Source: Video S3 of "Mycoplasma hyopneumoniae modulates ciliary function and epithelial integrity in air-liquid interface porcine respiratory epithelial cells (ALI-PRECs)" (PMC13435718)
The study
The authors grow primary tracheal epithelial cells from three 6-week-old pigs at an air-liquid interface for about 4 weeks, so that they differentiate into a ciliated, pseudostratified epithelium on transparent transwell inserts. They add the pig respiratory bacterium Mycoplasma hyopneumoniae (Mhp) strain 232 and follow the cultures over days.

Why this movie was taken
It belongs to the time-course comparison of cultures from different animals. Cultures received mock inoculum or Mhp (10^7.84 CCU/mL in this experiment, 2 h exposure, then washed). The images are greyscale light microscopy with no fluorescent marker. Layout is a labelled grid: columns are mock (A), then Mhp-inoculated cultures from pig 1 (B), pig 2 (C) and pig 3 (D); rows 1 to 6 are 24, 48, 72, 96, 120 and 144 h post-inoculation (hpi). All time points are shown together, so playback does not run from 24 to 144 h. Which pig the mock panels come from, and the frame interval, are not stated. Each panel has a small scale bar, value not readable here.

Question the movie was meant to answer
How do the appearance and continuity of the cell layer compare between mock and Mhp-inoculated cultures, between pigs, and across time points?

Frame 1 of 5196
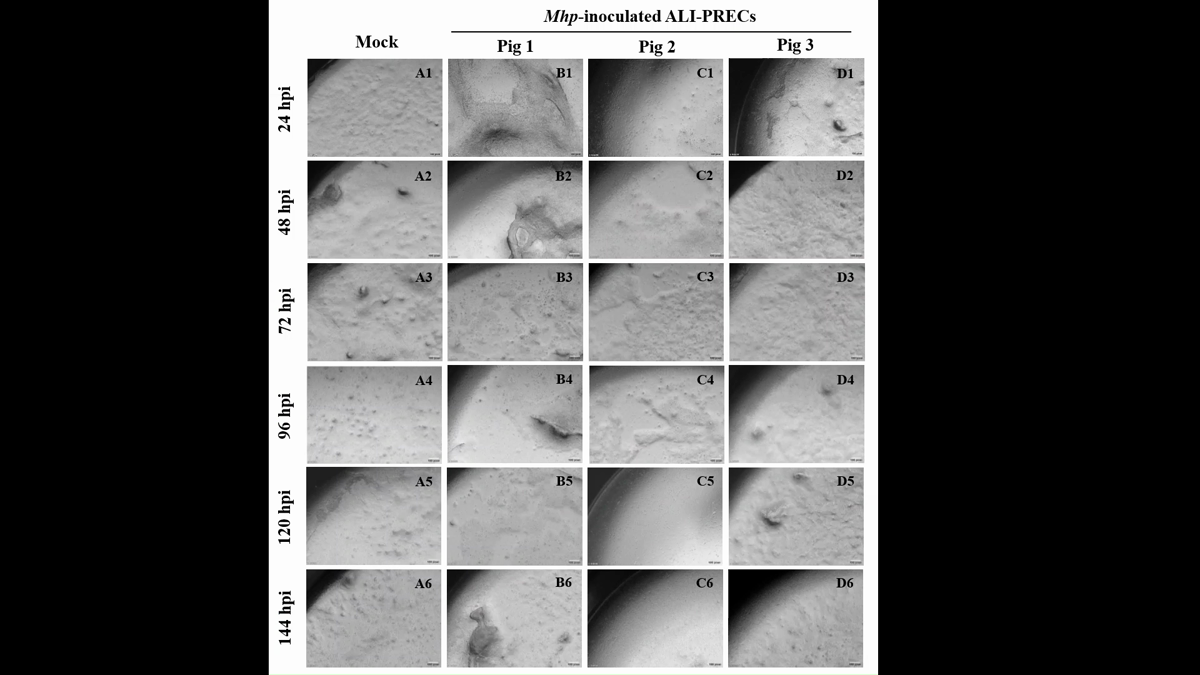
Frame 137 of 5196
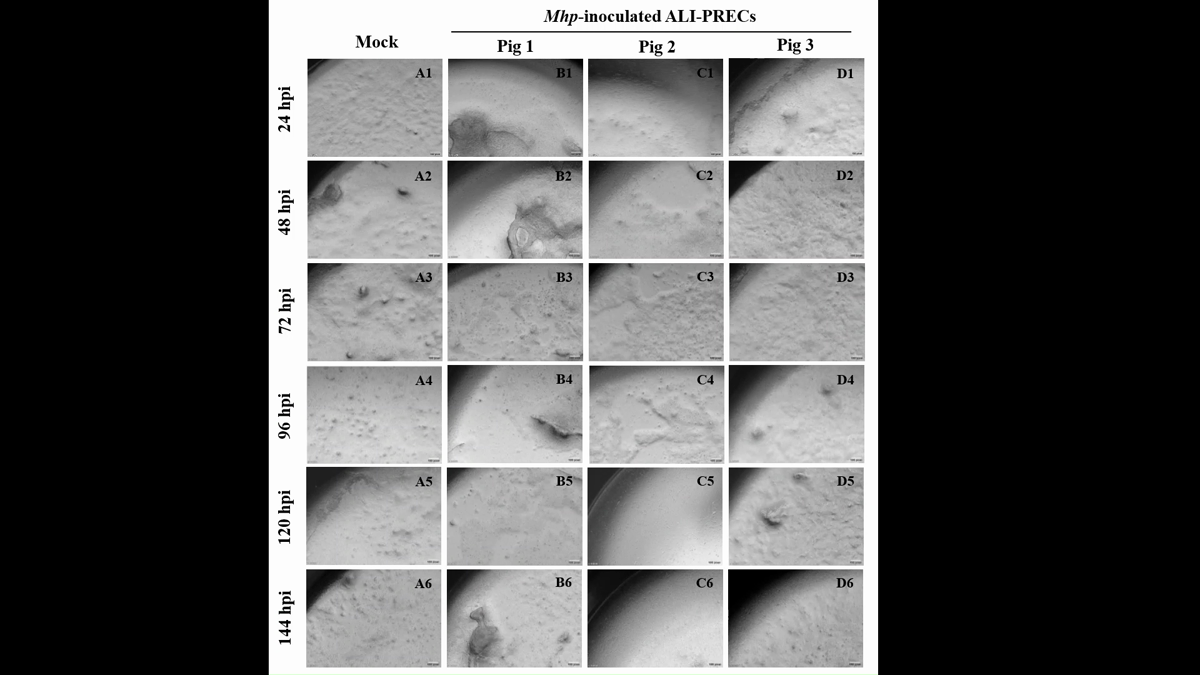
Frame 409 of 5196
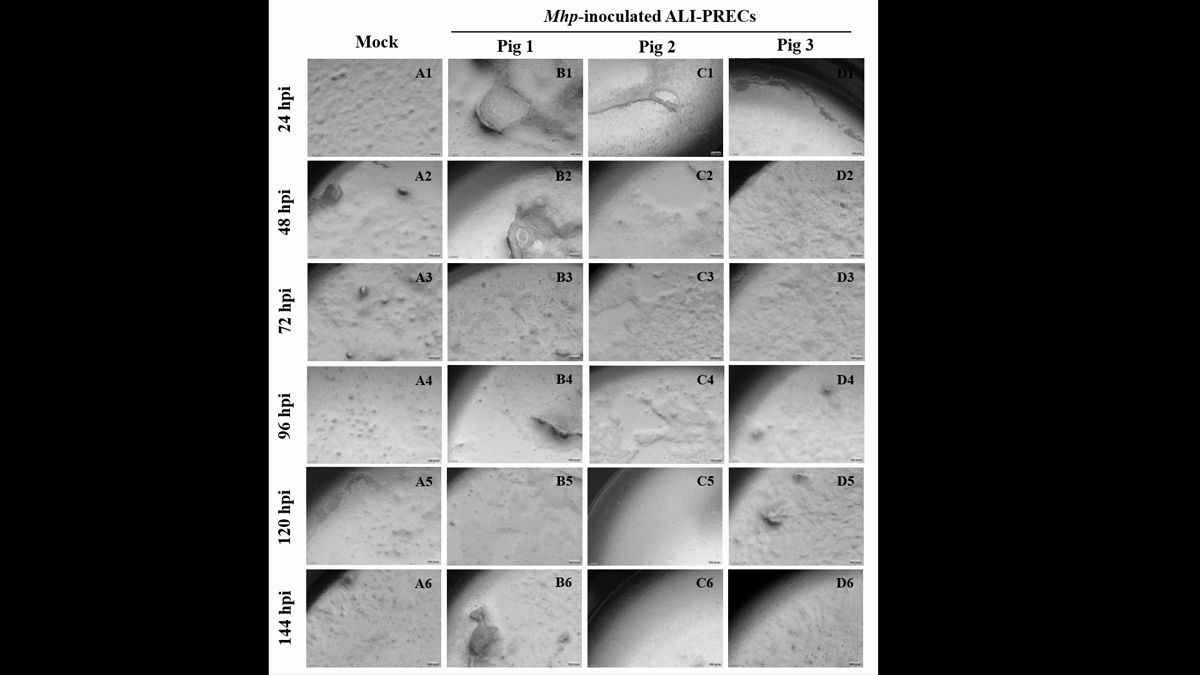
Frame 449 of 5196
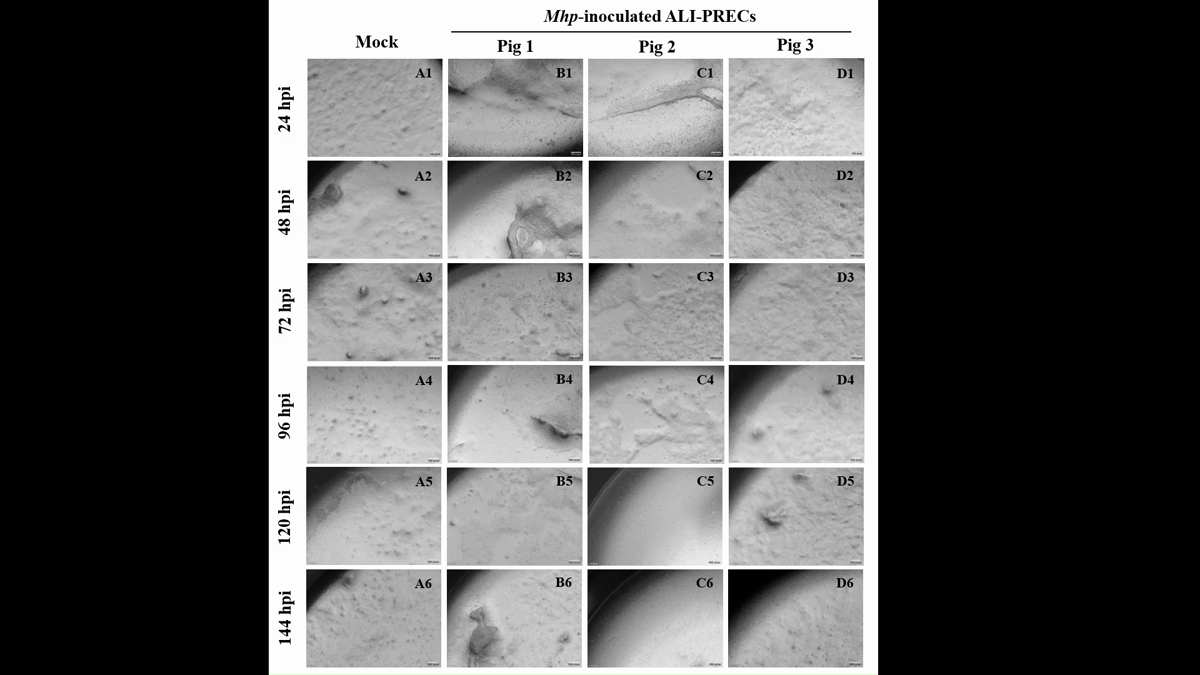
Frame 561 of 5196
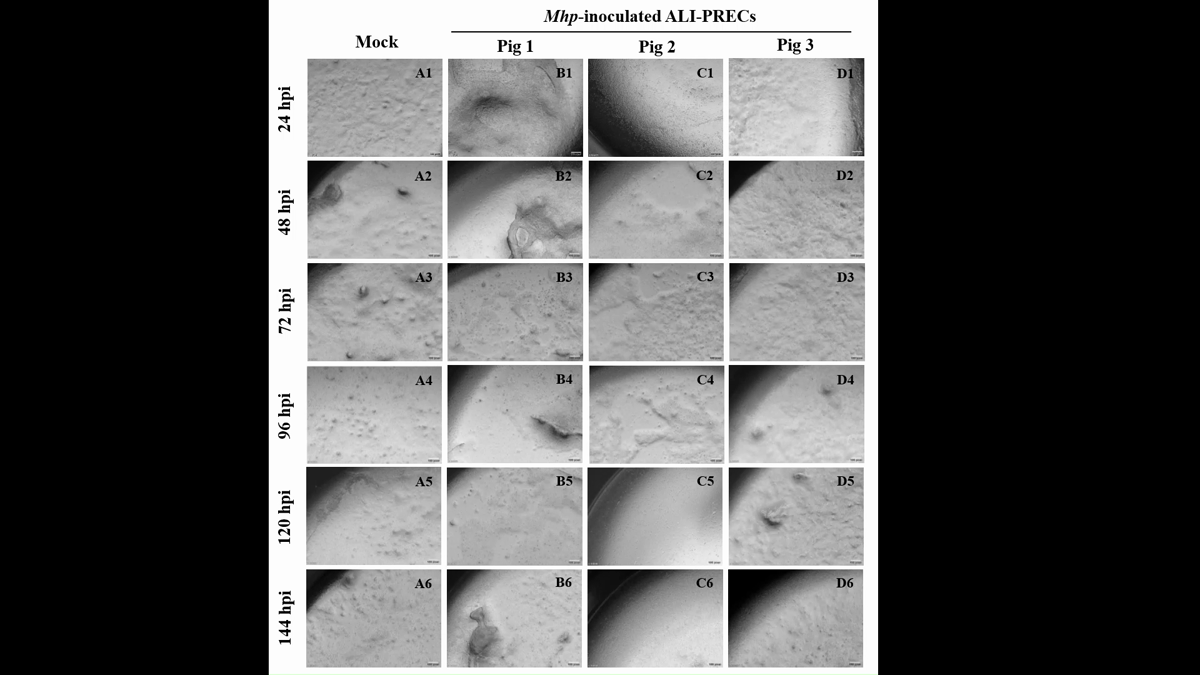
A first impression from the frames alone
The sheet has already failed on a large scale by 24 hpi, as joined tissue. Frames show thick folds, a sac-like heap and a broad sparse tract at the first sampled time, while the mock and pig 3 fields viewed at 24 hpi stay continuous. Mhp is known as a slow-growing organism that colonises cilia, so one day is early for loss that depends on bacteria multiplying and killing cells one by one. Inference: loss of basal anchorage with cell-cell junctions intact, driven by the high inoculum, a secreted or surface protease, or a pre-weakened donor sheet that washing peeled off. The movie cannot separate these.

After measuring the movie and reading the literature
Airway cell layer already peeled and folded at 24h
One day after a high dose of a pig lung bacterium, the one filmed culture from pig 1 had its airway lining pulled off its support as a joined, folded sheet; the source paper already reports folding at this time, and why the sheet let go was not tested.

What would decide the cause is missing: no images before 24 h, no killed-bacteria or spent-medium arm, no adhesion or junction stain. The claim kept is therefore about what is seen: in 1 of 1 pig 1 survey at 24 h, the cell layer had come away as a joined, folded sheet.

The panel is a survey across one insert, not a time-lapse. Stitched, it shows a folded sheet with clear windows, a sac and a heap, pulled from most of the rim. The connected object covers about 36% of the measured disc, a threshold-dependent figure. Dark fold area is 12.5% against 1.2% in the 24 h mock. That measure does not carry over to the other pigs: mocks at later days reach 4.4%, above pig 2 at 24 h. By inspection, pig 2 also has cleared windows and a rolled edge, so 2 of 3 pigs show interior tearing; pig 3 is broken at the rim.

The proposed refutation can be partly checked. In Fig 4, 0 of 3 pig-matched mock fields at 24 h has an open fold; the pig 1 mock has only a dark spot. Damage in Fig 1 follows dose. Both weigh against a sheet that would have peeled anyway, but one field per pig cannot exclude insert variation.

The idea that growth is not needed has mixed support. For it, Mhp DNA on cells does not rise after 24 h and pig 1 nuclear loss is already near its later level. Against early completion as a rule, nuclear loss in the dose study rose from 24 to 72 h, bacteria below the membrane increase to 144 h, and the authors describe increasing severity in two pigs. P46 is low at 24 h and peaks at 48 h. Growth in the first day was not measured.

Lost anchorage with joined cells is visible only as shape. Plasminogen capture with matrix damage is published for Mhp, and a review calls plasmin activation at adhesion sites unresolved, so it is a candidate. Spent medium in the inoculum is not excluded: the kinetic mock was infection medium, and the Friis control, intact at 72 h, is presumably fresh.

Pig 3 has the most Mhp DNA and the most continuous interior, but with three pigs, and cells lost together with their bacteria, this is a weak lead.

The paper already states 'epithelium folding as early as 24 hpi' and cites this video. The finding is real, already reported, and its cause is open.

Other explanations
1. Weak pig 1 sheet peeled by the rinse, infection only contributing (25%). For: all inserts are rinsed apically, pig 1 is worst, and only one pig 1 survey was filmed. Against: pig 1 mock field continuous, pig 2 also torn on inspection, damage dose-ordered. One mock field per pig cannot exclude insert-to-insert variation.
2. Inoculum medium or secreted products (10%). For: stock grown in Friis medium while the kinetic mock received infection medium; dilution lowers spent medium along with bacteria. Against: Friis mocks look intact at 72 hpi and the paper reports no Friis effect. Fresh Friis (presumed) is not spent medium, and the authors leave secreted products open.
3. Cell-by-cell killing first, then collapse (5% as sole cause). For: rounding and aggregation described. Against: a continuous folded sheet holds most of the dense area at 24 h.
4. Imaging artefact (<1%). Rim dimming, stage motion and frozen frames were checked; folds return when the stage returns.

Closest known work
PMC13435718 (source, opened): the nearest and the same observation, folding at 24 hpi in this experiment. Left as new: only a size for the pig 1 sheet and its description as one joined object.
PMC12182672 (opened, selected passages): Mhp390 binds plasminogen and is reported to promote degradation of matrix and tracheal epithelial cells in Transwells. Same: a possible route to lost anchorage. Differs: undifferentiated cells, coated beads, no sheet folding in the passages read.
PMC13632039 (review, opened, selected passages): proposes plasmin could degrade fibronectin and laminin; calls activation at adhesion sites unresolved.
PMC7733983 (review, opened, selected passages): lists surface proteases and hydrogen peroxide.
PMC10269845 (not opened, abstract opening only): plasminogen capture by GAPDH and matrix degradation.
PMC7504950 (porcine ALI, paracellular route) and PMC303270 (tracheal organ culture): could not be opened; known only from citations.

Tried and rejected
Cross-day trend of fold area in pig 1: fields differ and are operator-chosen. Smooth area as a measure of bare membrane: scored 14% in the mock at 120 h. Dark area as a test for pigs 2 and 3: mock reaches 4.2-4.4% at 48 and 96 h, so it does not separate them. C1 mosaic fraction: two poor joins. Absolute size: scale bar unreadable. Granular texture returning around the pig 1 fold in Fig 4 at 96-144 h as re-covering: not measured, focus could explain it.

